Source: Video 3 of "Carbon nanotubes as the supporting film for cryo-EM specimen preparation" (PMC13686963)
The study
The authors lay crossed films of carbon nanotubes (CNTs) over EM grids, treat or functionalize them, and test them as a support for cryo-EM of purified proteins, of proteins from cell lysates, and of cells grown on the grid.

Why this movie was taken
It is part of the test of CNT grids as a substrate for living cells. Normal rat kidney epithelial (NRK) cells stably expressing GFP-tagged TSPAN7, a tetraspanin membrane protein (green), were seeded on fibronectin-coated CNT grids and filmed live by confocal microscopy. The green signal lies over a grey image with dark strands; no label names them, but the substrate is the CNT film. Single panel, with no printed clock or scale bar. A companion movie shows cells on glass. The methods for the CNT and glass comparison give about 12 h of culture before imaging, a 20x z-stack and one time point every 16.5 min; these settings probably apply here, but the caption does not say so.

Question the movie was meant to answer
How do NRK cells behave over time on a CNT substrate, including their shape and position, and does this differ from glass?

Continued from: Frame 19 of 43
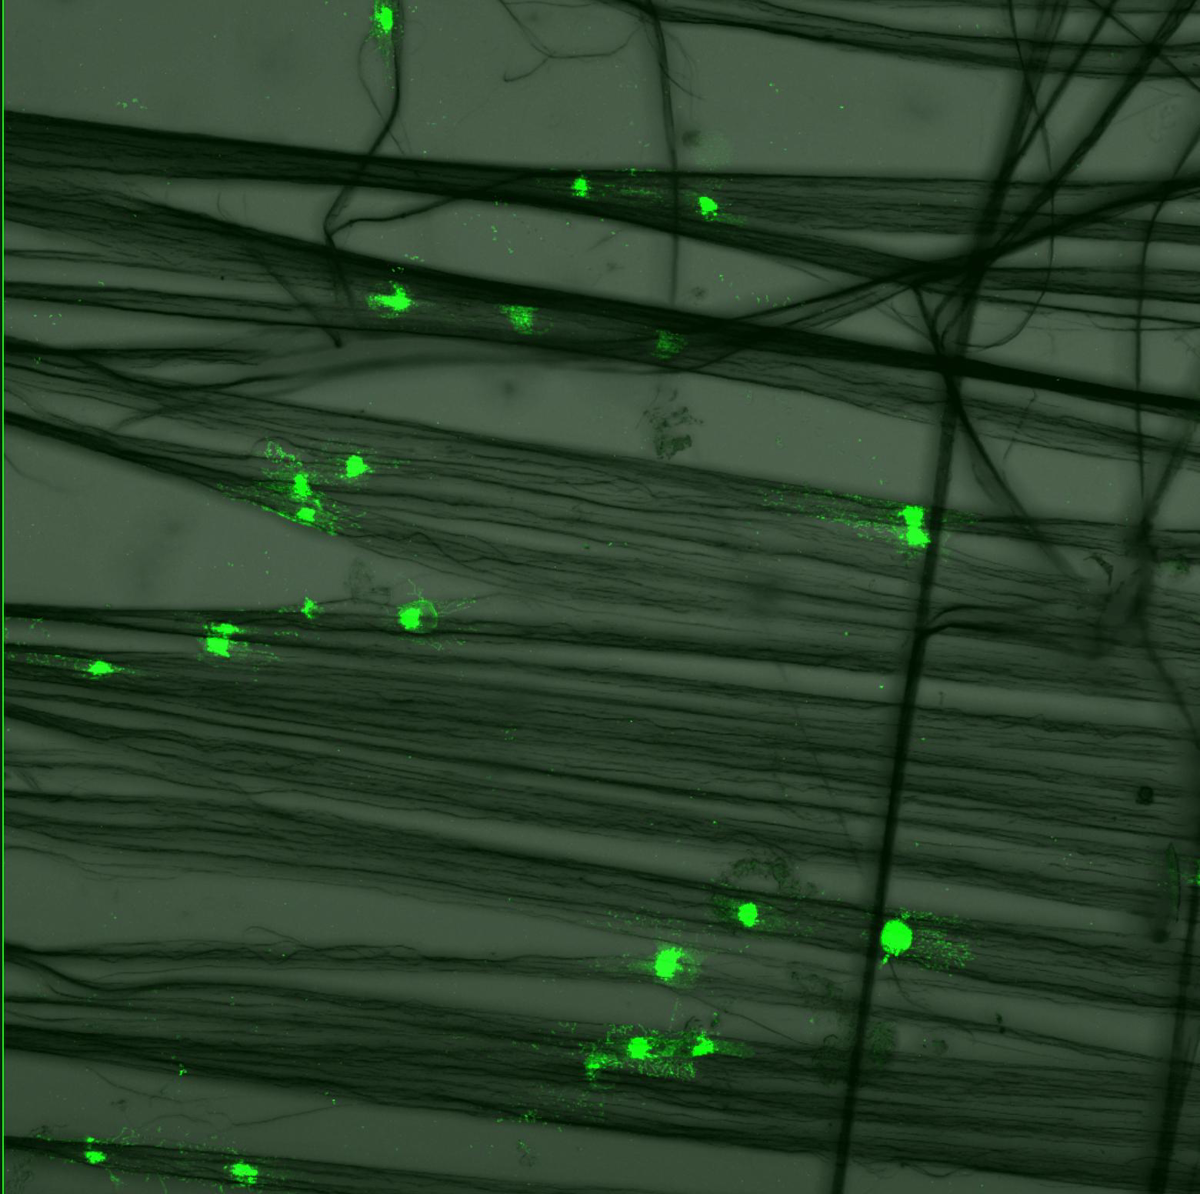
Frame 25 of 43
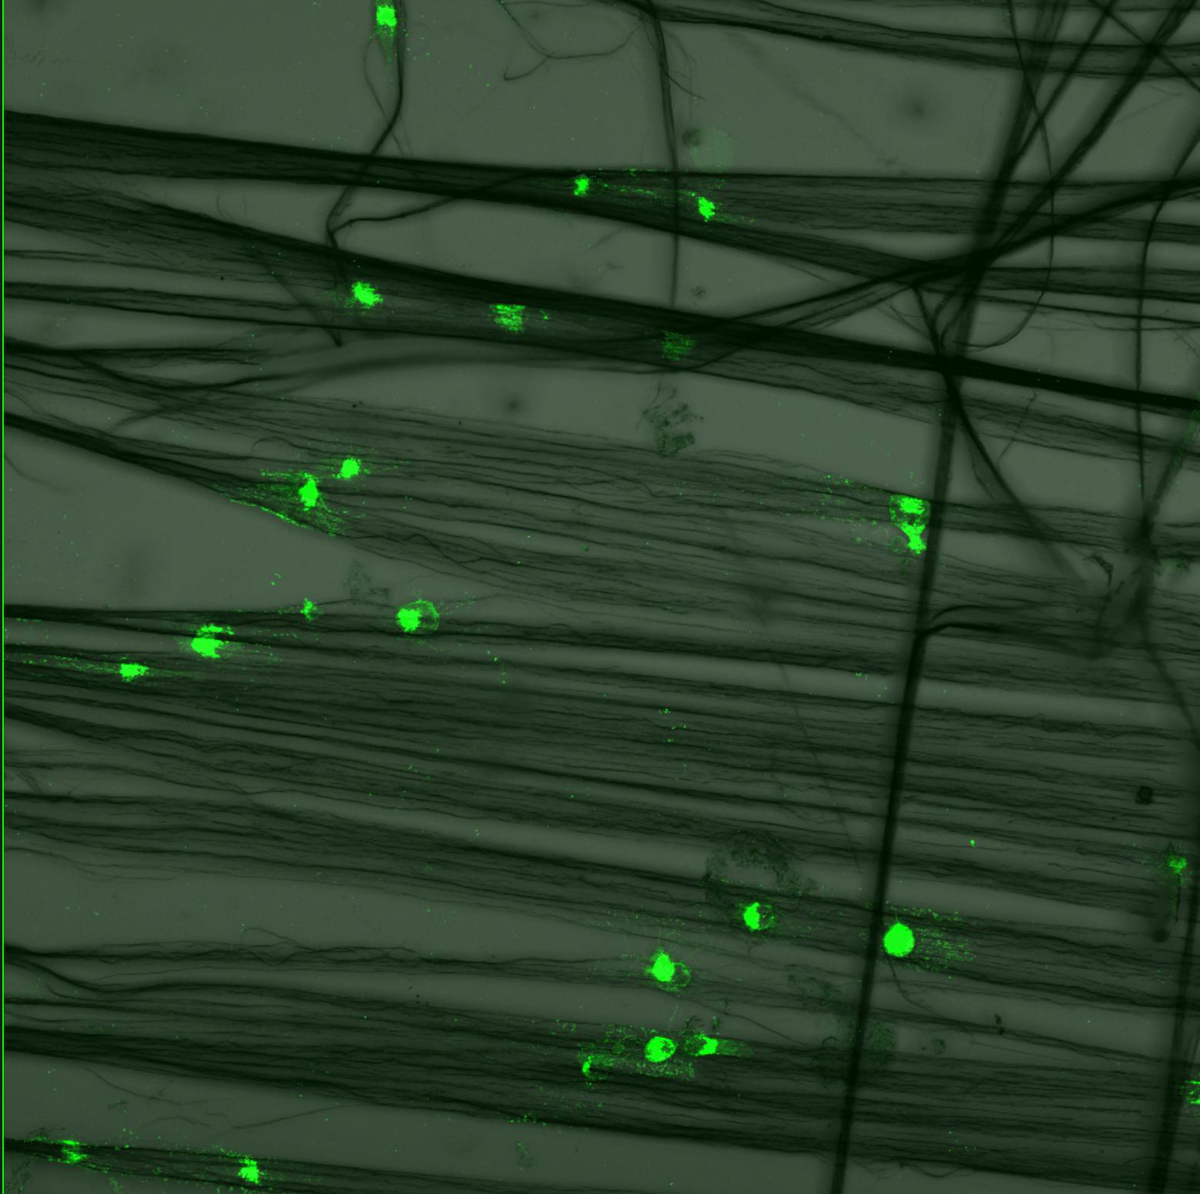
The cell beside the lower crossing bundle remains a smooth sphere without dividing for about 80 to 100 minutes, if images are 16.5 min apart, up to twice as long as the earlier mitoses. A delayed or arrested mitosis now looks plausible, as does an ailing cell. Its TSPAN7-positive streaks persist, so it probably remains tethered to its old footprint.

Thin TSPAN7 rims now outline more cells: two settled cells lower in the field, and the cell at the upper crossing, whose rim encloses both its bright mass and darker spaces. The earlier one is still there, and its rim likewise joins around the bright mass. The rims are therefore probably the cells' own outlines, with vesicles crowded to one side and a nucleus or large vacuole in the dark part; nothing here shows what triggers this.

At the left of the middle strands, two bright masses merge where the daughters sat. This could be one cell gathering its vesicles or the sisters overlapping again. The lower sisters draw closer still. On the upper bundle the left cell first moves toward its neighbour, then retreats further and becomes compact. The cell at the upper crossing loses most of its trailing fibres, probably by retraction or breakage, while the left-edge newcomer creeps on along its strand.

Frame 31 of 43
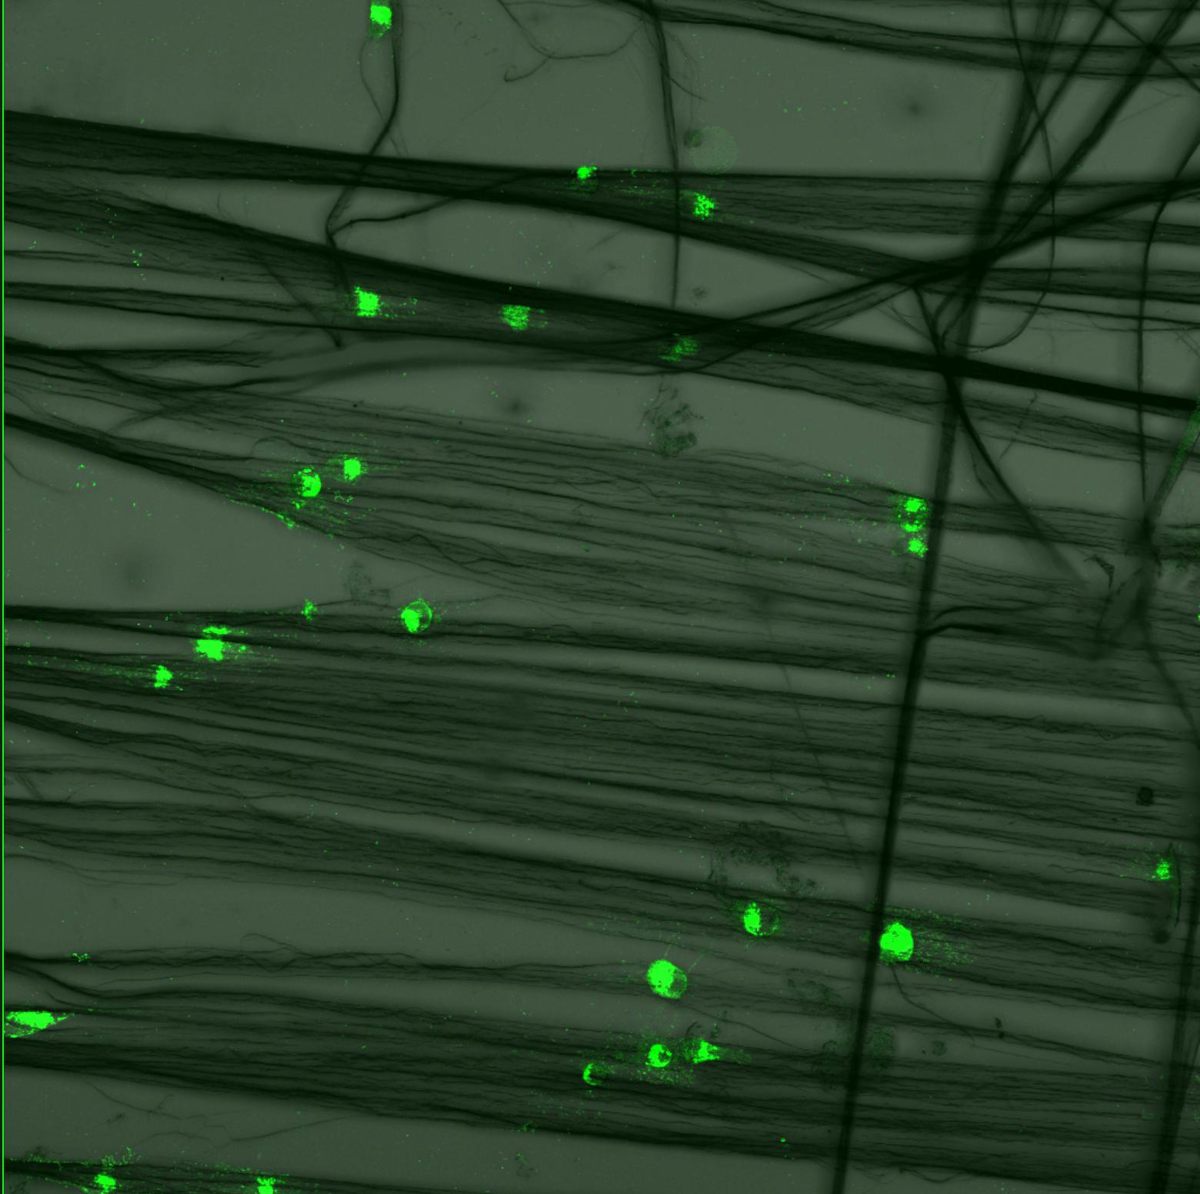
The rounded cell beside the lower crossing bundle still has not divided after roughly two and a half to three hours, at 16.5 min per image, which makes a normal mitosis unlikely. Its smooth outline turns lobed and it enlarges by about a quarter only in the last interval, which could be late cytokinesis, respreading without division, or blebbing of an ailing cell.

A nearby rimmed cell gathers more TSPAN7 into a compact body that fills much of its rim. The rim therefore probably is the cell's own outline, drawn in as the cell becomes compact, with the remaining dark part a nucleus or vacuole; rounding for mitosis remains possible.

The left-edge newcomer crawls up beside its neighbour, almost touching, slows, then backs away in the final interval. This fits contact inhibition, although no contact is resolved. On the lowest bundle, two cells that arrived separately both shift the same way, with the rear one gaining on the other.

On the lower bundle, another cell arrives quickly, from a trace at the edge to a tapered body within about one interval. Its point lies along the strand, consistent with contact guidance.

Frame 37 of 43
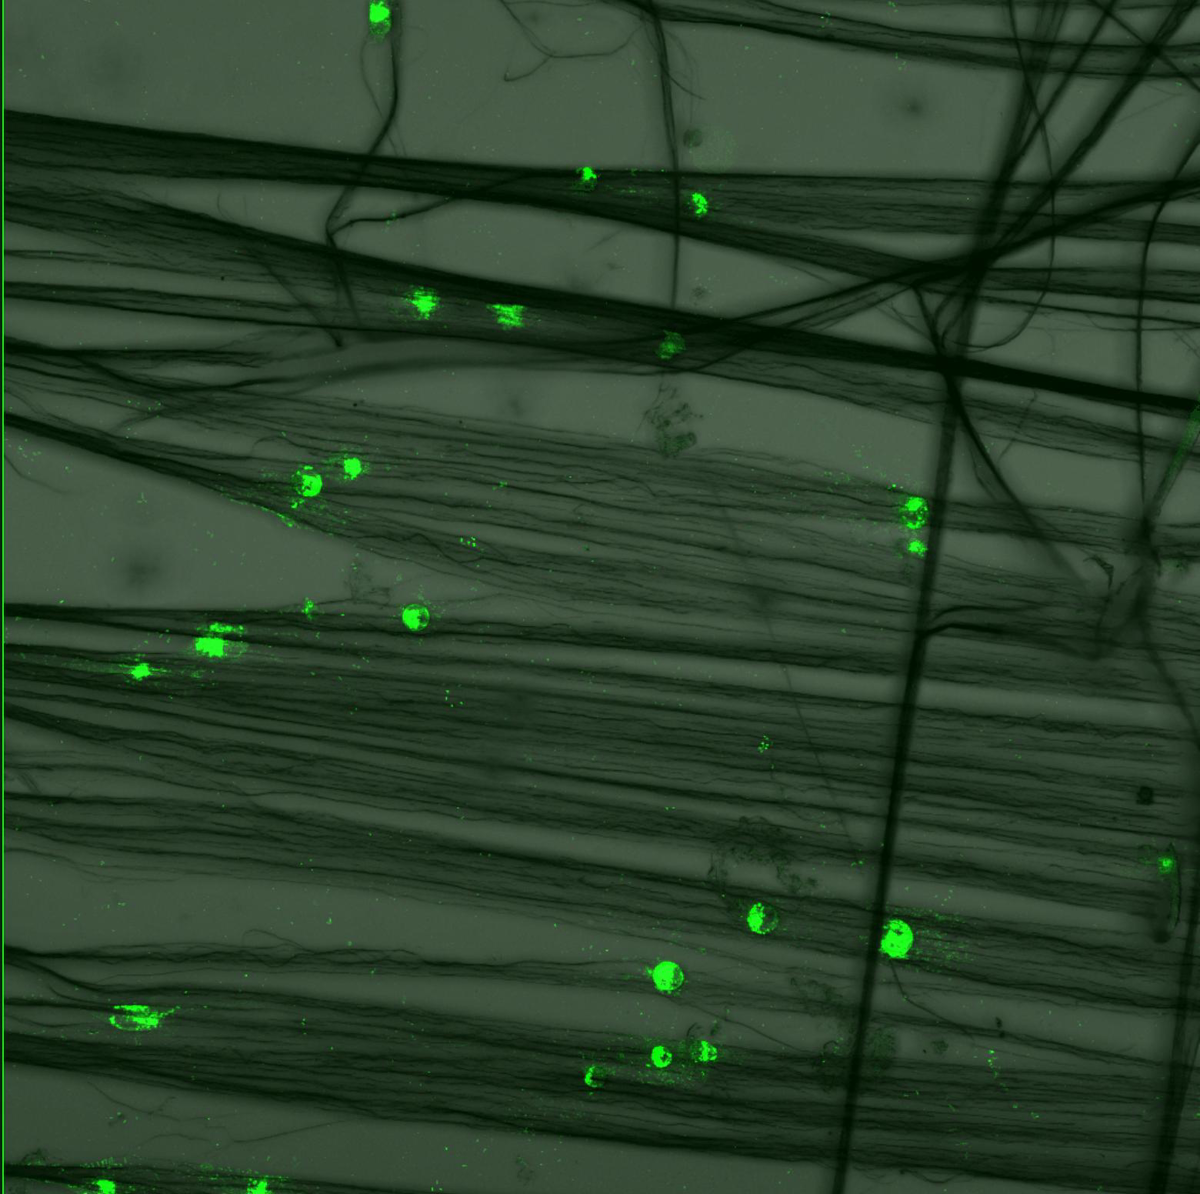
Single cells keep commuting along the strands while more of the settled cells round up. On the upper bundle, the left cell turns around again and, after a pause, crawls steadily back toward its nearly stationary neighbour, almost halving the gap. The lower-bundle newcomer pauses, surges inward in one interval, then advances more slowly. TSPAN7-positive extensions run ahead along the strand and its rear stays rounded, consistent with protrusion, gripping, then actomyosin pulling the body up. The left-edge newcomer backs off mainly in one step, then stays put, stretched along its strand.

The sphere beside the lower crossing bundle becomes rough-edged and patchy but still has not split after roughly four to five hours, at 16.5 min per image, so late cytokinesis now looks unlikely. The filled, rimmed cell does not divide either, which weakens mitotic rounding. The upper-crossing cell draws its existing rim into a tight round outline, a faint rim flanks a left-hand cell, and a triangular lower cell becomes compact. Cumulative stress or light damage is possible, but untested here.

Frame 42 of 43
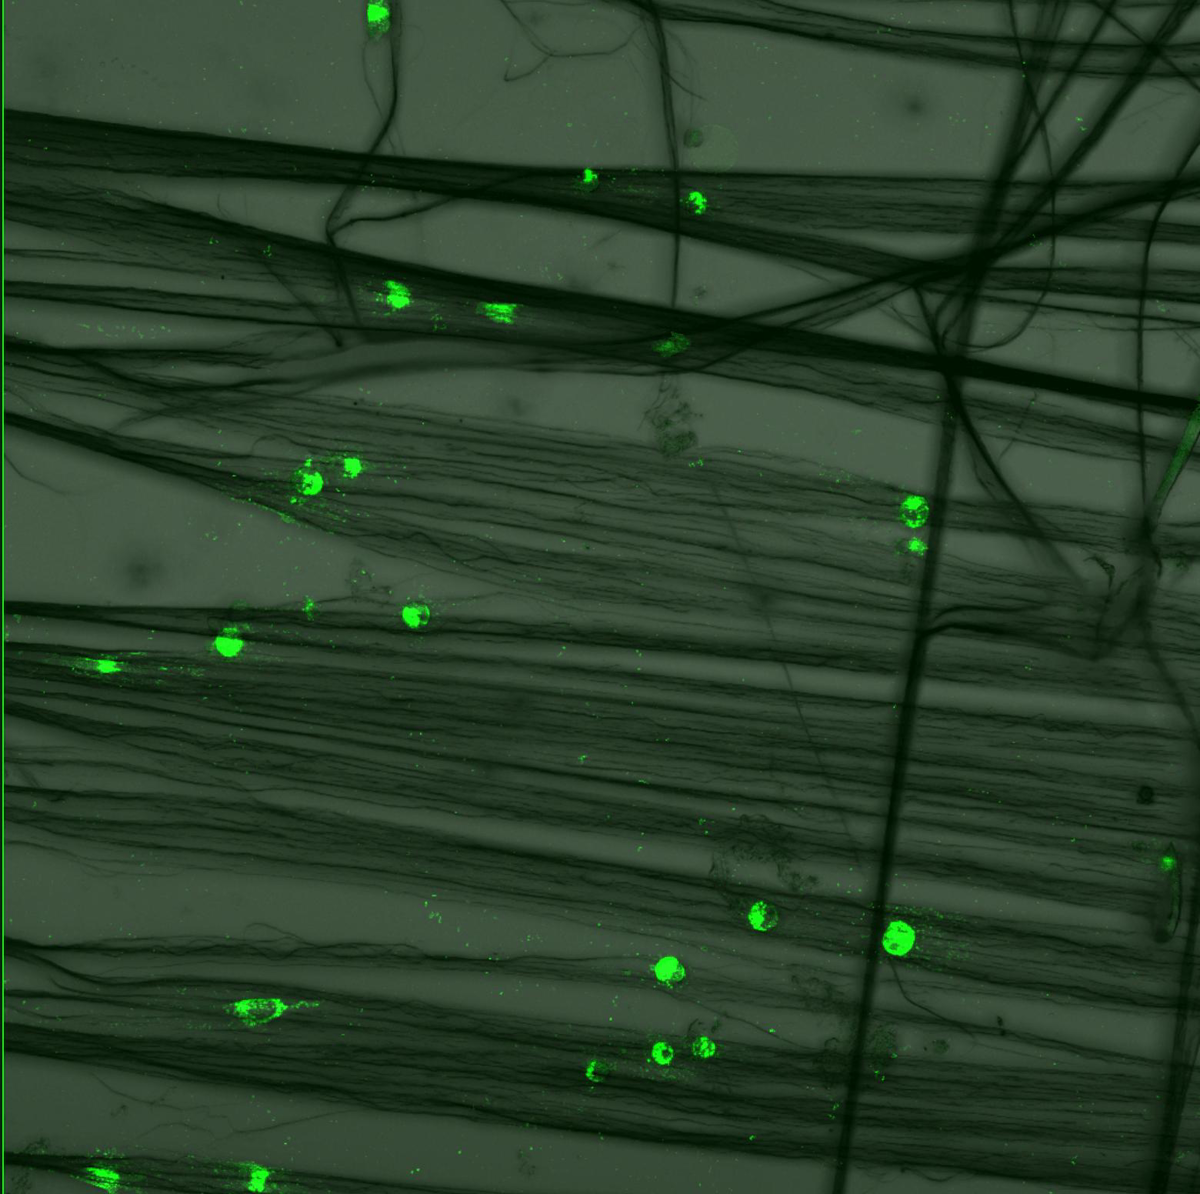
The lower-bundle newcomer now crawls on more persistently, covering about twice its own length along the strand. A thin TSPAN7-positive extension leads throughout and the body narrows into a spindle, as expected if adhesions and actomyosin pull along one fibrous axis.

The long-settled spread cell at the left edge of the middle strands, beside the first left-edge newcomer, abruptly pulls in its ragged margin and stays as a smooth, bright, undivided body. This cell has been in view since the start without dividing, so mitotic entry is possible; stress rounding is an alternative. Its straight upper side follows a dark strand that crossed the cell all along, so the second bright patch above it is probably the same cell partly hidden. Its elongated neighbour resumes backing away, trailing fibres. On the upper bundle, the left cell again retreats after approaching its neighbour, which strengthens repulsion without proving contact.

The sphere beside the lower crossing bundle regains a smooth, round edge but keeps dark patches inside, so its patchiness did not progress to division or fragmentation. Scattered puncta far from cells come and go between time points, so many are probably drifting particles rather than deposited membrane.

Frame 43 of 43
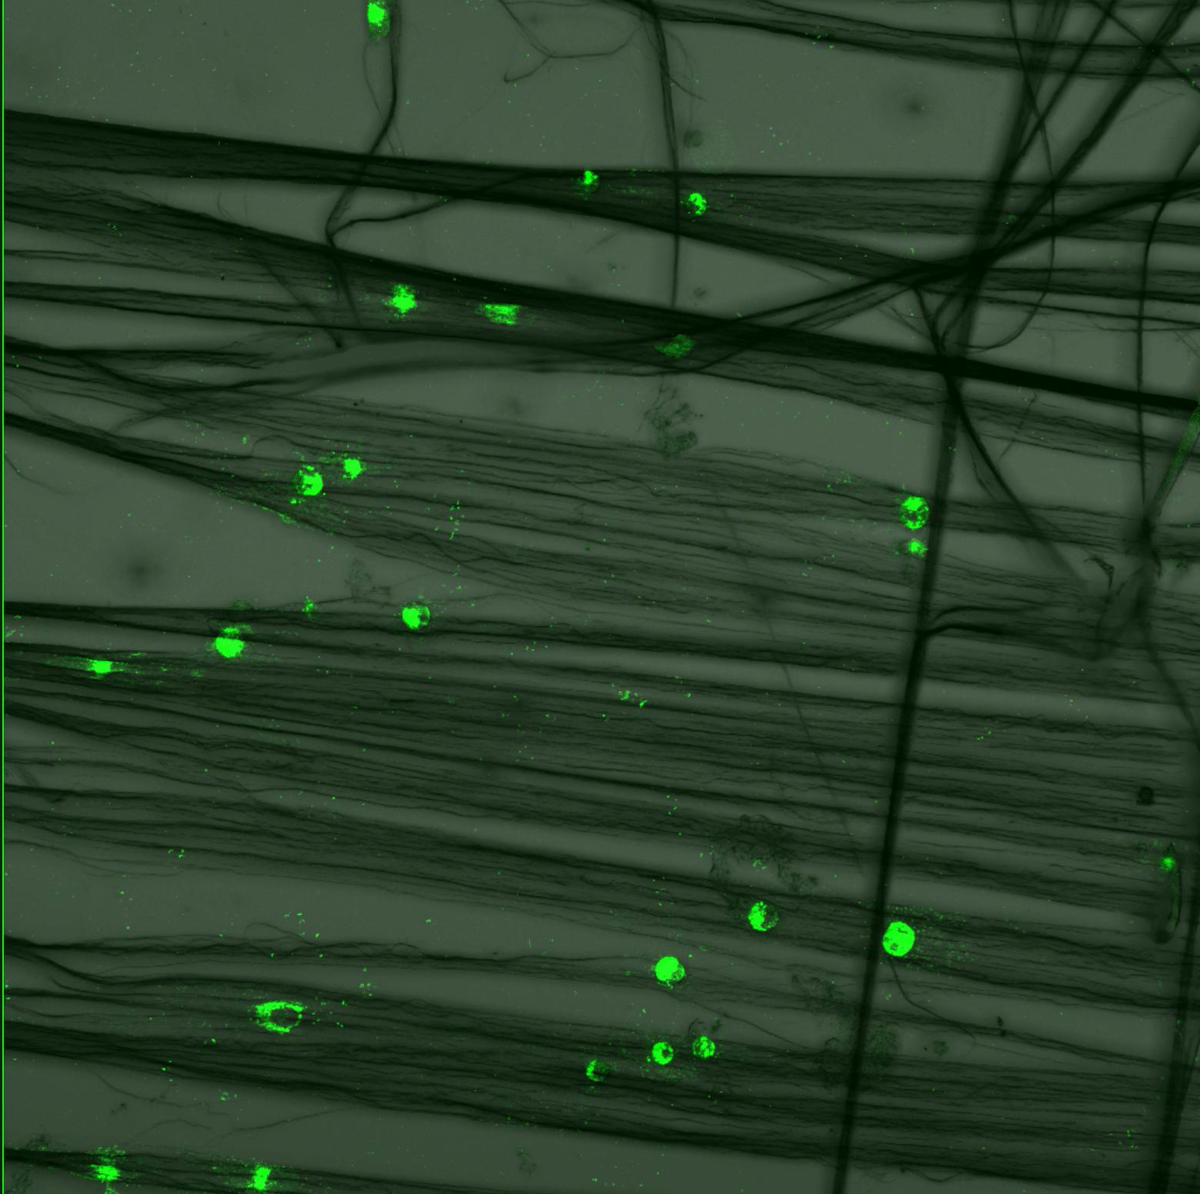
The lower-bundle newcomer ends its spindle-shaped run and reshapes. Its body still advances by less than half its length, but the TSPAN7-positive leading extension is gone and the cell shortens, so the front has probably been withdrawn as its adhesions let go. TSPAN7 now encircles a dark oval, thinnest toward the former front. The oval is probably the nucleus, which excludes this membrane protein, with vesicles crowded around it, though a large vacuole could look similar. The few puncta ahead may be remnants of the extension or drifting particles.

The recently contracted cell at the left of the middle strands stays smooth and undivided, its straight side still marking the strand that crosses it. The sphere beside the lower crossing bundle remains undivided after roughly five to six and a half hours, at 16.5 min per image.

Overall, these cells grip, divide and crawl on nanotubes, often along strands, but many end compact. Cells on glass in the companion movie also round up and leave fibres behind, so nanotubes need not be the cause.

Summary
NRK cells grip the fibronectin-coated nanotubes, divide and crawl on them. Integrin adhesions and actomyosin traction probably drive this, but neither was labelled. Times assume 16.5 min per image. Nine of the 43 frames exactly repeat the one before, so the movie spans about 9 h if these are padding, or 11.5 h if they fill missed time points.

At the start, cells were spread or elongated, with TSPAN7 concentrated centrally and in streaks along the strands. Three cells divided, by about 0.3, 1.7 and 3 to 3.6 h, and a touching pair at the start had probably just divided. The last two mitotic cells stayed round for roughly 50 minutes, surrounded by TSPAN7-positive streaks, probably retraction fibres that kept them tethered. Daughters respread and moved apart, usually along strands, then paused or reversed.

From about 4 to 5 h, a cell beside the lower crossing bundle rounded and never divided. Thin TSPAN7 rims outlined more cells as they became compact, and their streaks thinned. Some cells stayed motile: one crawled in along a lower bundle after about 6 to 8 h, became spindle-shaped, then shortened at the end.

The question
The movie answers the first part. NRK cells attach, divide and migrate on nanotubes (frames 1–14), and their shape and path often follow the local strand (frames 1, 11, 37–42). Guidance is not absolute: many cells hardly move, directions reverse, and one daughter pair parts across the strands (frame 19). Spread, streaked cells dominate early, whereas compact or rimmed cells are common by frames 37–43, so shape changes more than position for most cells.

The companion glass movie, with about six cells, gives a limited comparison. On glass the cells spread broadly with short TSPAN7-positive fibres all round the margin and no shared axis, none visibly divides, and bodies shift by about one cell width or less. On nanotubes, streaks and paths line up with strands, and a few cells travel several body lengths. Late rounding is common to both: a glass cell becomes round inside its old footprint by frame 20, and another shows the same rim with a bright mass to one side at frame 43. The compaction therefore need not come from nanotubes; light, culture conditions or time are open. The fields are too few, and the glass signal fades and blurs too much late on, to compare rates.

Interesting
First, no division is visible after about 3.6 h, while one cell stays rounded for about 5 to 6.5 h and others compact or form rims. This could be mitotic arrest, stress or light damage. I am confident of the prolonged rounding, not of its cause. Similar rounding on glass favours a shared cause. A DNA dye, a death marker and lower light doses on both substrates would test it.

Second, TSPAN7-positive footprints outlast mitotic rounding and lie between daughters (frame 11), then become sparse by frame 43. They may anchor and guide respreading, since in other cells such fibres guide the spindle and keep a memory of interphase shape (PMC7614879). Persistence is clear; function is a guess, and bleaching could contribute to the late loss. Cutting fibres by laser and labelling integrins would test it.

Third, a cell on the upper bundle repeatedly approaches and retreats from an unrelated neighbour, and a left-edge newcomer backs away after nearly touching another cell (frames 28–34). In contrast, the cell that meets a resident at the upper crossing stops there (frames 15–19). Contact inhibition along a fibre is possible, with low confidence. Faster imaging of thin protrusions, or removing the neighbour, would test it.

